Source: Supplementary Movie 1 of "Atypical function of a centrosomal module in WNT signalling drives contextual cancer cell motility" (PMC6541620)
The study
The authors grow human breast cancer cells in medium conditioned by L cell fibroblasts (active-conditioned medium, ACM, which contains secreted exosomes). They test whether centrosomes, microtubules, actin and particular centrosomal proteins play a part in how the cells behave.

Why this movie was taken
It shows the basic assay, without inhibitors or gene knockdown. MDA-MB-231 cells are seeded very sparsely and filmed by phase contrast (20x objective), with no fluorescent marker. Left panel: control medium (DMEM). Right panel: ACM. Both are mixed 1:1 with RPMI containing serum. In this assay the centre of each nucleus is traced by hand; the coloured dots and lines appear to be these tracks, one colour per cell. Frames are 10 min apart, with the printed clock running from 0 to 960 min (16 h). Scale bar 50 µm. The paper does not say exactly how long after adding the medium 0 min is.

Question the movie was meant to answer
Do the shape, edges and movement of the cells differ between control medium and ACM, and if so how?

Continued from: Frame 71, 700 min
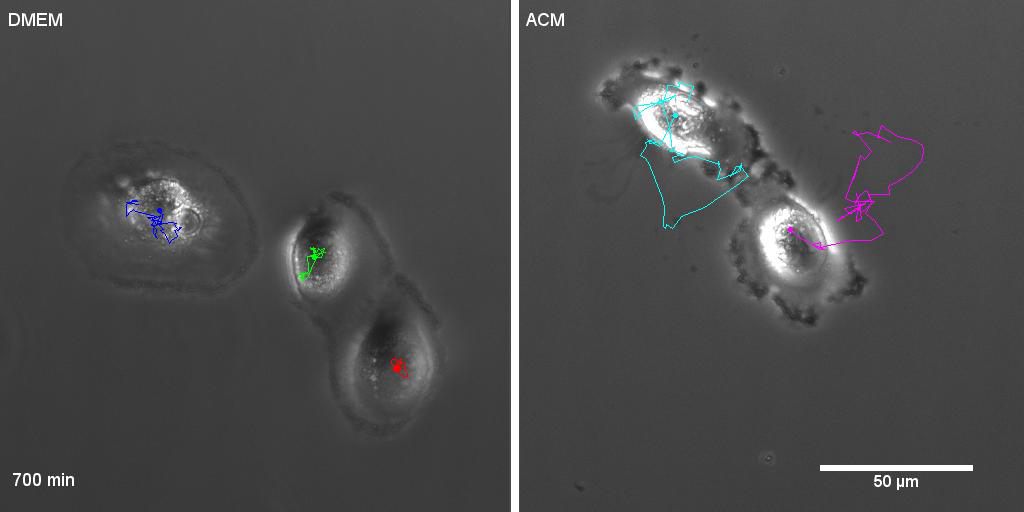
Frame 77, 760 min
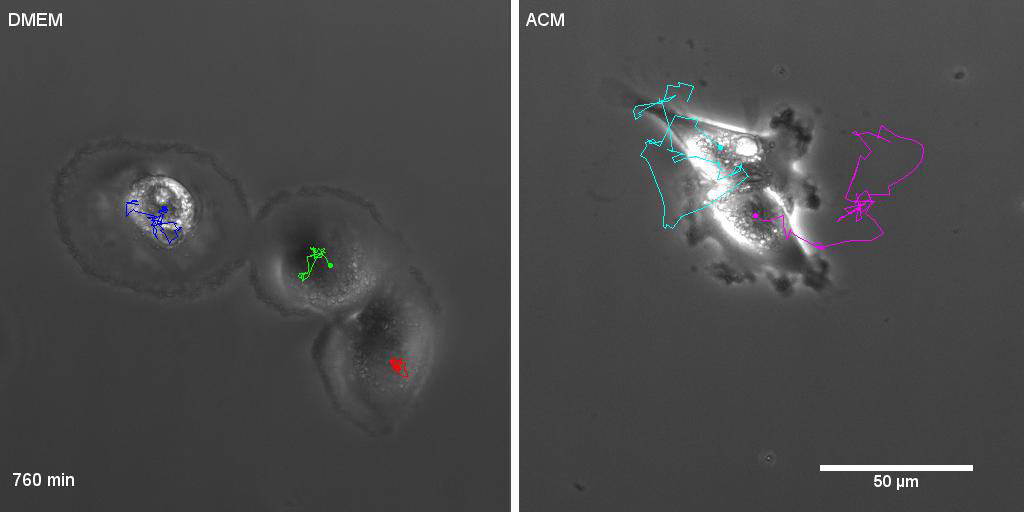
The ACM cells stay together this time instead of recoiling, and their nuclei converge from about 53 to 25 µm apart. In the right-hand cell, the crescent facing away from the contact collapses between 710 and 720 min, leaving retraction fibres, while ruffles facing its neighbour persist. From 740 min the bodies abut and ruffling has gone from the interface but continues on the free edges. Contact may therefore suppress protrusion locally without causing repulsion; cell–cell adhesion could hold the pair, though overlap is also possible. The left cell's outer pole loses its ruffles and thins into a taut tail by 760, as its nucleus advances about 10 µm in 20 min. The right nucleus moves about 12 µm toward it, mostly after 720.

In control medium, the middle cell's withdrawal was temporary: it flattens from 740 min and respreads to meet the larger cell by 760, weakening the case for contact inhibition. Its nucleus shifts about 6 µm the other way; the other two barely move.

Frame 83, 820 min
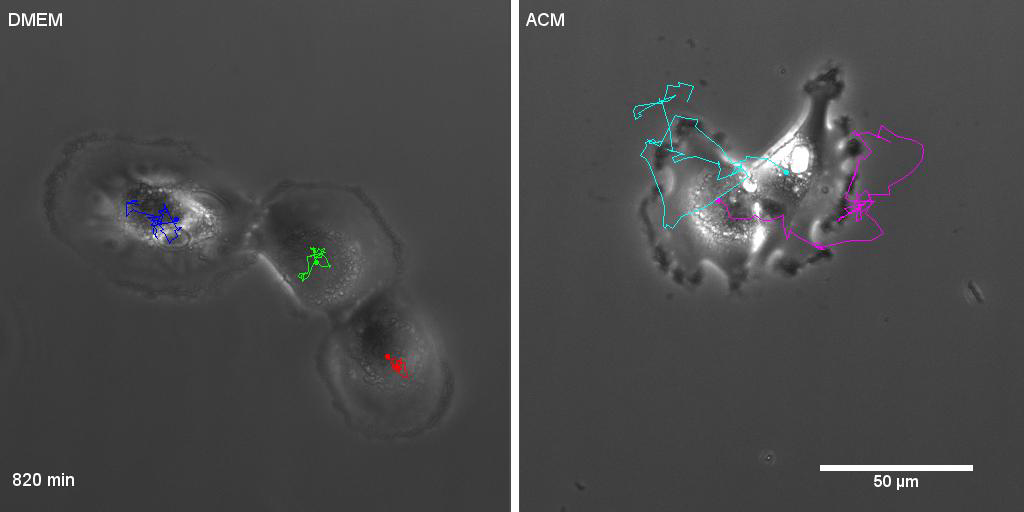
The ACM pair now behaves as a rotating doublet: each cell pushes at its free edge, and the two slide past one another instead of separating. The left cell's tail briefly ruffles at its tip by 780 min, then tears free between 790 and 800, when its nucleus advances about 7 µm of a total 23 µm. The right cell's nucleus creeps about 13 µm the opposite way, and its narrowed outer pole withdraws by 810. The nuclei stay about 19–25 µm apart as the line joining them turns roughly 90°. The broad ruffled crescents now point away from the interface, which supports local suppression of protrusion by contact. Cell–cell adhesion probably holds the bodies together against this opposing traction, although overlap could still contribute.

In control medium, the middle cell pulls one flank taut but remains joined to both neighbours. The larger neighbour's thick body elongates toward the contact and its nucleus steps about 7 µm that way between 780 and 790, suggesting tension across the junction. The third cell's pointed rim rounds out, and the other control nuclei shift only about 5 µm or less.

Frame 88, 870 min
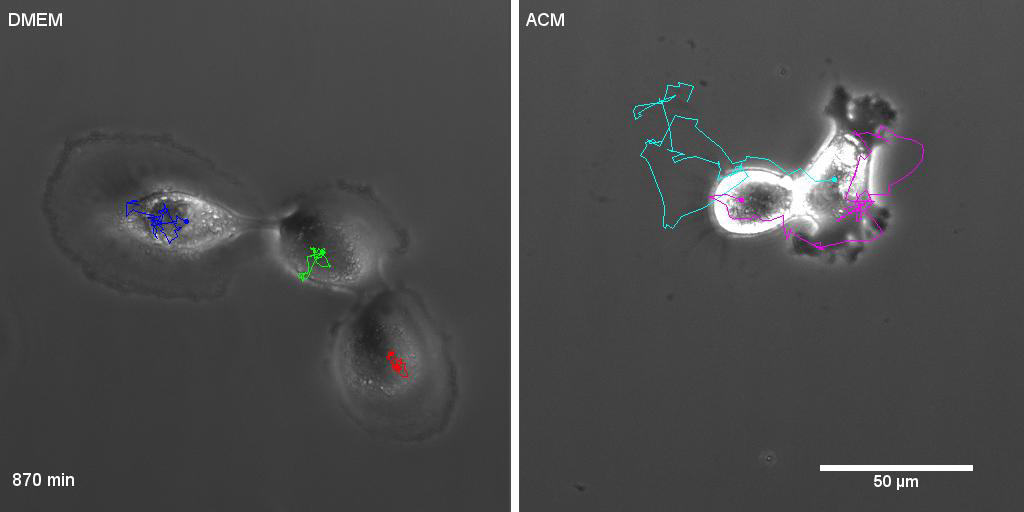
The ACM doublet stops rotating and becomes lopsided: one cell loses its outward traction while its partner keeps pulling. Until 850 min both cells redistribute ruffles among competing corners. The originally right-hand cell, now on the left, then withdraws all its free-edge lamellae by 860, leaving radiating retraction fibres, and contracts into a thick, smooth mound by 870. Its partner loses a pole beside the contact by 860 but keeps two ruffled ends separated by a taut edge.

Both nuclei then move about 10 µm in the partner's direction between 850 and 870, staying roughly 30 µm apart. The interface survives this collapse, making cell–cell adhesion more likely than mere overlap; the mound is probably both recoiling and being towed. Actomyosin contraction could explain the rounding, but mitotic entry remains possible.

In control medium, the middle cell retracts and thickens, and its contact with the larger neighbour narrows to a bridge, also suggesting adhesion under tension. Control nuclei shift only a few micrometres.

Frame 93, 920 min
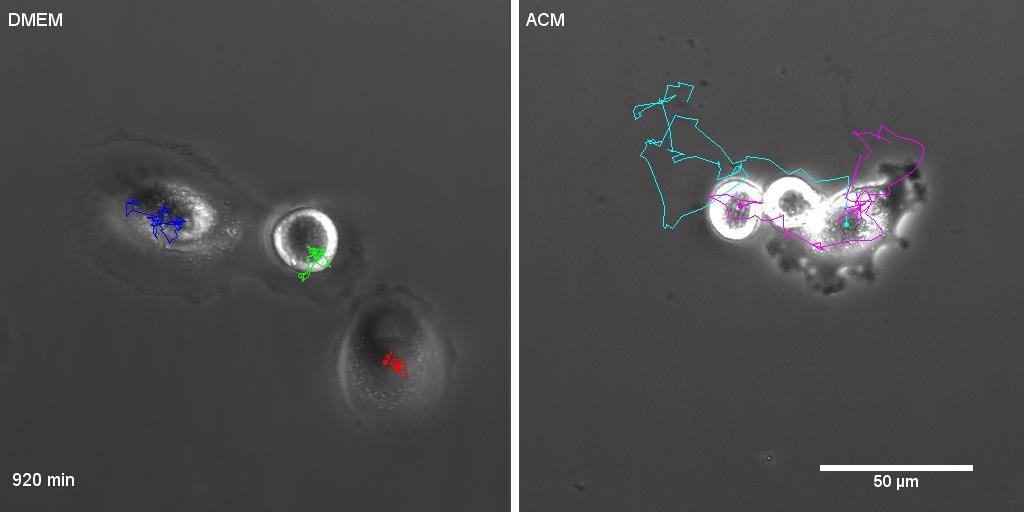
The rounded ACM cell was in mitosis: it becomes a smooth sphere by 890 min, holds that shape, then divides between 910 and 920 into two bright round daughters. This answers the question I left open at 870 and explains why its free-edge lamellae vanished; mitotic RhoA-driven cortical tension and loss of focal adhesions probably replaced migratory polarity. The trace follows the outer daughter, so its latest shift reflects division, not crawling. The inner daughter lies against the partner, so their association survives; HeLa cells in mitosis likewise weaken matrix adhesion but strengthen adhesion to neighbours (PMC10104879).

That partner meanwhile stretches between opposing ruffled ends. Its upper pole narrows, then tears free between 900 and 910 min, leaving a long strand, and its nucleus moves about 15 µm into a widening ruffled crescent.

In control medium, the middle cell draws into a spindle between its two neighbours, then a teardrop, and is spherical by 910 min, free of the third cell. The sphere then slides about 6 µm toward the larger neighbour by 920, probably pulled by their remaining link. Mitotic entry is likely, making its earlier retraction perhaps preparatory, but division is not yet visible. The larger neighbour's nucleus rocks back about 6 µm as the bridge thins; the third barely moves.

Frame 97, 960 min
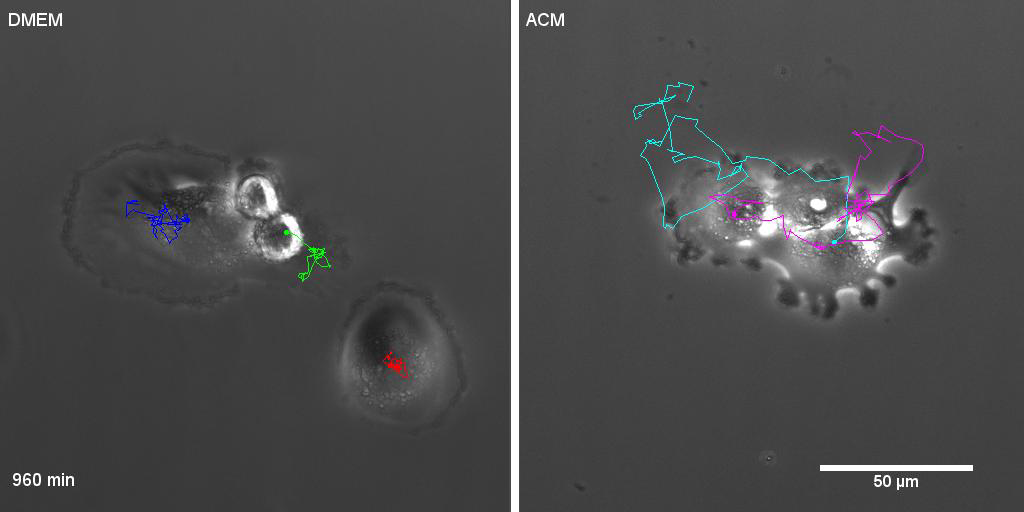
Division in both media is being followed by re-entry into the spread state. The ACM daughters rebuild adhesions and actin-driven protrusions quickly: the outer one ruffles at its free edge by 930 min, and both are largely flat by 960. Ruffles form facing outward while the shared borders stay quiet, as in the doublet before mitosis, so contact probably guides repolarisation. The partner keeps its broad front as its opposing arm thins, and its nucleus advances about 7 µm.

The control middle cell slides another 6–7 µm toward its larger neighbour as a single sphere, then divides between 930 and 940 min, confirming mitosis. Most of its track shift therefore precedes cleavage and probably reflects weak substrate adhesion and a pull through the contact, not crawling. At 960 its daughters are still mostly round, one with a small ruffled edge, whereas the outer ACM daughter had a broad ruffled margin at a similar age; one division per medium cannot make this a treatment effect. The larger neighbour flattens into a wide, faint rim without its nucleus travelling.

Across 16 h, ACM cells show ruffled, competing protrusions and nuclear paths spanning tens of micrometres; control cells show broad rims, and their nuclei stay within about 17 µm of their starts. That fits fibroblast factors raising motility, but five starting cells only illustrate it.

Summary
Sparse breast cancer cells must turn actin-driven protrusion, adhesion and actomyosin contraction into a front and a rear; here the two media give different outcomes. In control medium, the cells round and ruffle unevenly at first, then spread broad, nearly continuous lamellae (550 min) around nuclei that wander only a few micrometres at a time. In ACM, protrusion concentrates in dense ruffled lobes separated by taut, inward-curved edges. Opposing lobes hold the cell in stalemate until one lets go, probably when its adhesions fail under contraction, and the nucleus then jumps, typically by about 6–18 µm (240, 340, 500–510, 590 min). Direction rarely persists, because new lobes soon compete. The ACM cells touched and parted twice (about 380–390 and 480–490 min), met again by 690–700, and rotated as a doublet from 760 to 820. One rounded from 870 and divided between 910 and 920. The middle control cell, touching its larger neighbour on and off and joined to the third cell from about 570, divided between 930 and 940. By 960 the ACM daughters had largely respread, while the younger control daughters were still mostly round.

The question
Yes for these cells, but the movie answers only partly for the treatments. Shape and edges differ clearly: broad, faint rims in control, against compact, angular bodies with dense ruffled lobes, tails and retraction fibres in ACM (550 and 760 min). Movement differs most in distance travelled: by 760 min, before either division, the ACM nuclear traces ran about 250–270 µm, the control traces about 50–110 µm. Because ACM paths loop, distance from the start is a poor guide. It was about 19 and 34 µm in ACM and at most 9 µm in control at 760, yet one ACM nucleus was only about 3 µm from its start at 550 and the other about 6 µm at 700, while one control nucleus had ranged about 17 µm at 350. By 190 min one ACM nucleus had already reached 18 µm, before the jumps near 240. Five starting cells, late contacts and an unknown exposure time prevent generalisation, and nothing here identifies exosomes or WNT signalling as the cause.

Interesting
1. ACM nuclei move in bursts when a pole releases. Adhesion failure may therefore limit speed, rather than protrusion. The timing is well supported, the mechanism only moderately. Image paxillin and myosin II together, cut single poles by laser, and see whether mild myosin inhibition prolongs stalemates.

2. The ACM doublet loses ruffles at its interface, ruffles outward and rotates, and the association survives mitosis. Contact may suppress Rac locally while adhesion holds the cells together, despite the mesenchymal character of this line. Control cells also formed a taut bridge, and one rounded cell slid toward its neighbour before dividing, so adhesion is probably not specific to ACM. I am fairly sure of the pattern, but it is one pair. Test with Rac biosensors, cadherin staining and knockdown, and many staged collisions.

3. The outer ACM daughter ruffles outward within about 10–20 min of division, the inner one later, with quiet shared borders. Sibling contact or retained retraction fibres may set the new polarity. Confidence is low: there is one division in each medium, and the control daughters were followed for only about 20 min. Film many divisions in both media, label fibres and centrosomes, and use micropatterns or fibre ablation to separate these cues.

